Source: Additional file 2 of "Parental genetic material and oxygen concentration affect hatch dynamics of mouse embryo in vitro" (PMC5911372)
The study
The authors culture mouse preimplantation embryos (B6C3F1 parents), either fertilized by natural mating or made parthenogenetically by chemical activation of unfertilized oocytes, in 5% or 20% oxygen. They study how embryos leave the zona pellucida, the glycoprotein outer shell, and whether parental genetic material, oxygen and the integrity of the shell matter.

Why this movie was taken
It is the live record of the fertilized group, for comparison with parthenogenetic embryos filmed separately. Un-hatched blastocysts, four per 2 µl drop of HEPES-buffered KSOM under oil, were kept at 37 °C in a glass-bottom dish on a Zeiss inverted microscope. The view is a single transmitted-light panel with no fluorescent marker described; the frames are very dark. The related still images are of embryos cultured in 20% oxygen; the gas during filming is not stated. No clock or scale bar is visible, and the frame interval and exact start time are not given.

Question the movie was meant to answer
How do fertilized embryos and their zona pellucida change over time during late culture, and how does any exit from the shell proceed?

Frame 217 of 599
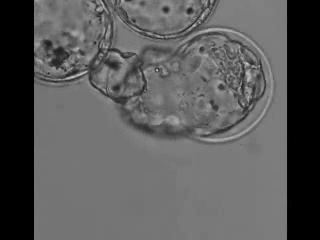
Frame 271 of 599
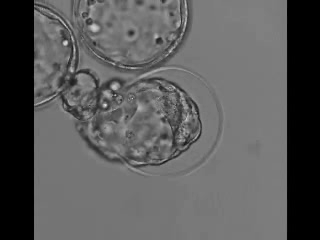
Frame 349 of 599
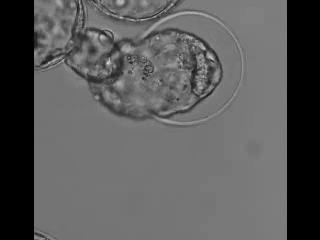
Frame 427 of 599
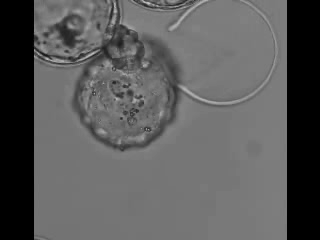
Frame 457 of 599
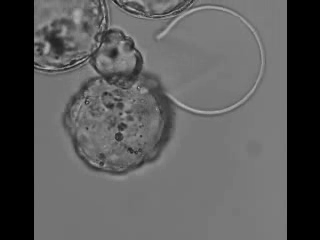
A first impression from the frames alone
Final exit takes place with the embryo slack inside its shell, not pressing against the rear of the zona. Seen: from the collapse at 271 until the rear leaves (between 393 and 410 on these sheets; 399-405 in the notes), a wide empty crescent separates the trailing end from the zona. Established: hatching is often explained by blastocoel expansion loading the shell. Inference: the last step here cannot depend on pressure against the far wall. Force is probably exerted only at the mouth, by inflation of the outer lobe plus epithelial tension or cell crawling across the rim. This separates what opens the shell from what empties it.

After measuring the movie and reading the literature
Hatching embryo finishes exit without touching rear shell
In one fertilized mouse embryo that collapsed halfway through hatching, the rear stayed away from the far wall of the shell in the plane of focus while the embryo re-inflated, first inside and then outside the shell, and slipped out.

A blastocyst leaves its zona by filling its cavity, opening the shell and passing through. The first reader noted that one fertilized embryo left while its rear was far from the shell, called it slack, and concluded that wall pressure cannot drive the last step. The tests of cause (z-stack, pressure, inhibitors after herniation) cannot be run on this movie, so only the geometry is judged.

The gap is real in the focal plane, in 1 of 1 fertilized exits and 7 of 7 measured frames after collapse. The rear lies 4-5 px from the shell at frames 240-250, then 25 px at 274, 41 at 300, 23 at 360 and 35 at 399, for a zona radius near 55 px. A 2 px change in outline moves this by about 2 px. Collapse begins by 262-266, and few independent images cover the exit.

"Slack" fits frame 300 but not the exit. Projected area rises 73% from 300 to 399, to 81% of its value at 250. This happens in two phases. Until 345, 82% of the growth is inside the shell and the gap narrows, which counts against any idea that all new fluid goes outside. From 345 to 399 the inside falls by 563 px and the outside gains 2,744 px. The tail overlaps the mouth until roughly 423-441, later than stated. Total area then drops again by 459.

My explanation, at about 50%, is that the lobes share a cavity and the unconfined outer lobe takes the later fluid. A published study of mouse hatching proposes such flow. Rim recoil is a serious rival: the embryo is about 80 px wide at the mouth at exit, and the empty mouth later spans about 43 px. Actomyosin may contribute, since blebbistatin traps embryos mid-hatching. A neighbour moved about 8 px in the critical step, so jostling remains possible. Contact outside the focal plane is not excluded.

In 2 of 2 parthenogenetic movies a gap also precedes release, with the embryo expanded and no prior collapse. A late gap is partly plain geometry; the early persistent gap was seen only in this embryo.

The source paper reports slow emergence but, in the passages read, not the collapse, gap or area change. Figs 1 and 4 show single time points. Collapse and re-expansion during hatching are known. What remains new is a measured detail in one embryo.

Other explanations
Rivals can act together, so the figures do not sum to 100%.
1. Elastic recoil of the stretched rim ejects the tail (about 35%). For: width at the rim about 80 px at 399-402, empty mouth about 43 px later; fitted zona centre moves about (+18, -10) px from 399 to 402 while the tail tip stays near x = 253. Against: rotation and focus change the apparent mouth, the lower rim is hidden until about 552, and the neighbour moved about 8 px in the same step. Untested.
2. Trophectoderm contractility or crawling (about 30%). For: blebbistatin leaves mouse and human embryos stuck mid-hatching (PMC5572699). Against: no crawling resolved here; that treatment was not limited to the time after herniation. Untested.
3. Traction or jostling by neighbours (about 20%). For: the embryo touches a vesicle from the left embryo, and the neighbour shifts at 399-402. Against: neighbour shift is smaller than the zona shift and outside area rises steadily beforehand.
4. Geometry alone: any body leaving a shell leaves the far wall. True in part, supported by 2 of 2 other movies. It does not cover the early gap (274-345), which follows collapse with most of the embryo still inside.
5. Out-of-plane contact hidden by the oblique view (about 15%). Not excluded.
6. Repeat or splice artefact (under 5%): repeats are regular and the gap appears in all distinct images viewed.

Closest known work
Nearest: PMC5383253 (opened), time-lapse of mouse "8"-shaped hatching. Same: collapse and re-expansion during herniation, and proposed inside-to-outside fluid flow. Differs: no rear-gap measurement through final exit in the passages read; the outside part collapses repeatedly. Left as new: only the measured gap and the two-phase area change in one embryo.
PMC5572699 (opened). Same: says expansion and contraction cycles drive the blastocyst out, and blebbistatin or AmotL2 loss traps embryos mid-hatching. Differs: endpoint counts, no rear-wall geometry.
PMC6334947 (opened by keyword): human contraction and hatching areas; cites that in mouse contractions under 20% favour hatching and larger ones go with low hatching. Differs: no rear-wall analysis. Here the embryo hatched after a large collapse.
PMC3606362 (opened by keyword): laser-opened mouse zonae; mentions absence of expansion with full-thickness openings. Differs: artificial hole.
PMC4682972 and PMC7015891: opened by keyword only; nothing on a rear gap.

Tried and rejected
Zona fitting without masking locked onto the embryo outline, discarded. A second fit failed at 399 because the zona is cut by the frame; hand-picked arcs were used for 384 onward, with 1.7 px residual at 384. Gap values from 402 on are invalid. Outlines were traced once by one observer; only a 2 px margin was tested, with no independent segmentation. The fixed dark spot gave zero shift throughout and may be optical, so it is no stage reference. Time cannot be given in hours. An earlier draft said nearly all re-inflation was outside; the 300-345 areas contradict this and it was withdrawn. Searches did not return Niimura's contraction paper or the older hamster and mouse zona-escape papers.

